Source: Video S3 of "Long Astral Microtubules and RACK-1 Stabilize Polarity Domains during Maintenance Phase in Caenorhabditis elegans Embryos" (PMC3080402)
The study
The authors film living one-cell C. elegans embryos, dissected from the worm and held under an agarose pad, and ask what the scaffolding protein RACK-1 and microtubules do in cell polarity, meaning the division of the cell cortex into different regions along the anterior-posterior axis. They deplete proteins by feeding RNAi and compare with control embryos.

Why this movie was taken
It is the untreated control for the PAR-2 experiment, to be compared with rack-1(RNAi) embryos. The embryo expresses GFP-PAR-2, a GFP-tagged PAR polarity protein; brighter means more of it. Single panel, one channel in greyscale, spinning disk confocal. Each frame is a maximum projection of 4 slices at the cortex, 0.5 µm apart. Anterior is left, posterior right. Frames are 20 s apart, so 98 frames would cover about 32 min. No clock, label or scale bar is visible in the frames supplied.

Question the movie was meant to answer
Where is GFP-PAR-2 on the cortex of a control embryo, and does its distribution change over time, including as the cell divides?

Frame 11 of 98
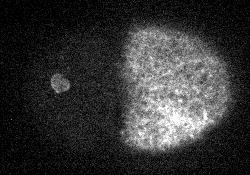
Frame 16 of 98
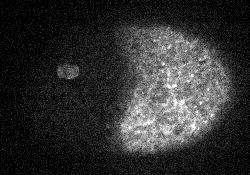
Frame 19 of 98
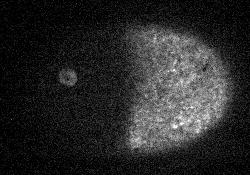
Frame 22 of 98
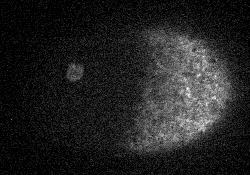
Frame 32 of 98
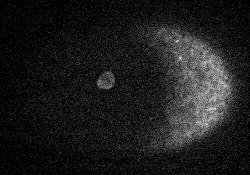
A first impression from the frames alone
PAR-2 front and presumed polar body travel posteriorly together, long after the furrow has gone. Frames: after the shallow groove has flattened, the centre of the PAR-2 front retreats by roughly a quarter of cell length, and the presumed polar body moves posteriorly by a similar amount. Most of this falls between frames 19 and 28, and both then settle together. The posterior limit stays put. Knowledge: PAR-2 is usually thought to hold near mid-cell through balance with PKC-3 once the domain is established, and anterior cortex can relax backward after polarising contraction ends. Inference: the boundary may be carried by recoiling cortex rather than set by local PAR-2 loss. That would make front position partly a mechanical readout. Tilt of the cell inside its eggshell is the main rival. For about two minutes the front outpaces the surface landmarks, so some PAR-2 may also leave.

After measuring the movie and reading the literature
PAR-2 edge retreat may be domain tilting
In one control worm embryo the PAR-2 patch appears to shrink backwards while a polar body on the surface also moves back, and the edge's changing curve and slant suggest, but do not prove, that the patch tilted away from the camera rather than shrank.

What could not be tested comes first. The far side of this embryo was never filmed, PAR-2 texture could not be tracked, and there is one control GFP-PAR-2 cortical movie. The cause of the retreat is therefore open.

The observation itself is real, in one of one. The centre of the front retreats from x about 125 at frame 13 to 180 by frames 26-32, and a presumed polar body moves from 57 to 105. Outline and posterior limit barely move. The two share direction and end points but not timing: step correlation is 0.15, the front leads the main movement, and after frame 32 it creeps forward 20 px while the polar body hardly moves.

The reader proposed recoiling cortex. Shape favours, moderately, the reader's named rival, tilt. The front changes from slightly bowed forward (-6 px) to a deep crescent (43 px), which uniform shrinkage would not give. From frame 19 its slant follows the polar body sideways (r=0.91). At cytokinesis the polar body sweeps aside in 40 s, the retreated sector goes with it, and the other side appears near the old position, with 24% more visible area and no dilution.

Much speaks against certainty. Before that sweep the detrended slant correlation is only 0.34, and it is negative in frames 1-10. The visible sides retreat too. Density fell from 121 to 83 over frames 14-23, so some PAR-2 may be lost. Cytokinetic flow coincides with the recovery. The paper's mid-plane controls tilt 4.6 degrees on average, none above 15, and tilt here would need about 30 by hand estimate. Controls S1 and S5, of other proteins, show no comparable shift (0 of 2). I put tilt at about 50%, one-sided recoil 25%, loss 20%.

Only S4 (rack-1 depleted) repeats the crescent and recovery, 1 of 5 other movies, and no other movie has a usable surface polar body.

The paper calls the control domain stable, but Fig. 2B shows the curved front. Fig. 2B resembles frame 20, three minutes after the frame resembling Fig. 2A, against a stated seven after furrow retraction; the match is by eye and depends on when retraction is counted. The paper describes shrinkage, rotated boundaries and realignment in depleted embryos, and rotation inside the shell is known in AB cells. What is left as new is a retreat in this control, with unproved cause. Full-depth stacks of several control embryos would decide.

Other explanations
1) Cortical recoil on the viewed face carrying the front (first reader), ~25%. For: PB and front share direction both ways (anterior in f1-13, posterior in f14-28); the sides also retreat; a one-sided recoil would also give a crescent. Against: step correlation 0.15, PB jump at f14-15 without the front, later forward creep of the front without the PB; posterior density does not rise as area shrinks ~40%. The proposed test, cortical velocity against front velocity, was tried with PAR-2 texture and was uninformative.
2) Real PAR-2 loss or shrinkage, alone or with flow, ~20%. For: front blurs; domain density falls 121 to 83 between f14 and f23 and whole-frame signal above background 1311k to 547k by f32; front leads the PB; a shrinking domain of this look is what the paper reports after rack-1 depletion. Against: crescent and slant, PB movement, and fast return at f53-56 (though correction flow could do that).
3) Focus change or stage drift, ~5%. Against: steady outline and posterior limit, PB stays in focus.
4) Bleaching alone: rejected, since it moves neither PB nor front back and forth.

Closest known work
Nearest opened: PMC3080402, the source: same kind of retreat, tilt and correction in rack-1(RNAi). Left as new: that its own control movie shows a retreat too, with a crescent front and a moving polar body.
PMC11194556 (passages read): whole-cell rotation inside the shell and ring-driven realignment in compressed worm AB cells and in mouse zygotes. Differs: later worm division, rotation during cytokinesis, not PAR-2 after pseudocleavage. It cites Bhatnagar, 'Axis convergence in C. elegans embryos' (Curr. Biol.), not found by search and not opened; from memory the likeliest prior account.
PMC6803361 (passages read): rotational flow at cytokinesis that scales with compression; bears on the f53-56 sweep only. Its cited Schonegg 2014 was not opened.
PMC4269833 (passages read): chiral flow in the zygote preceding whole-cell rotation.
PMC6985163 (abstract only): model of long-axis PAR patterning.
Domain correction at cytokinesis (source ref. 45; Schenk 2010 by memory) is known to me only through the source's summary.

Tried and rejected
Texture tracking, frame pairs and windowed averages: no usable displacement peak, also none at f53-56 where motion is visible, so it is no evidence either way. Position correlation 0.96: rejected as evidence of coupling. Tilted-plane geometry by hand: depends on uncertain scale, and gave a smaller bow than measured; no fit was run. Slant correlation: single embryo, autocorrelated series, circular-shift null is weak, partly driven by the f53-55 sweep; weak detrended before it and negative in f1-10. S7 fits after f33 failed. The '27% of cell length' is a share of the visible cap.

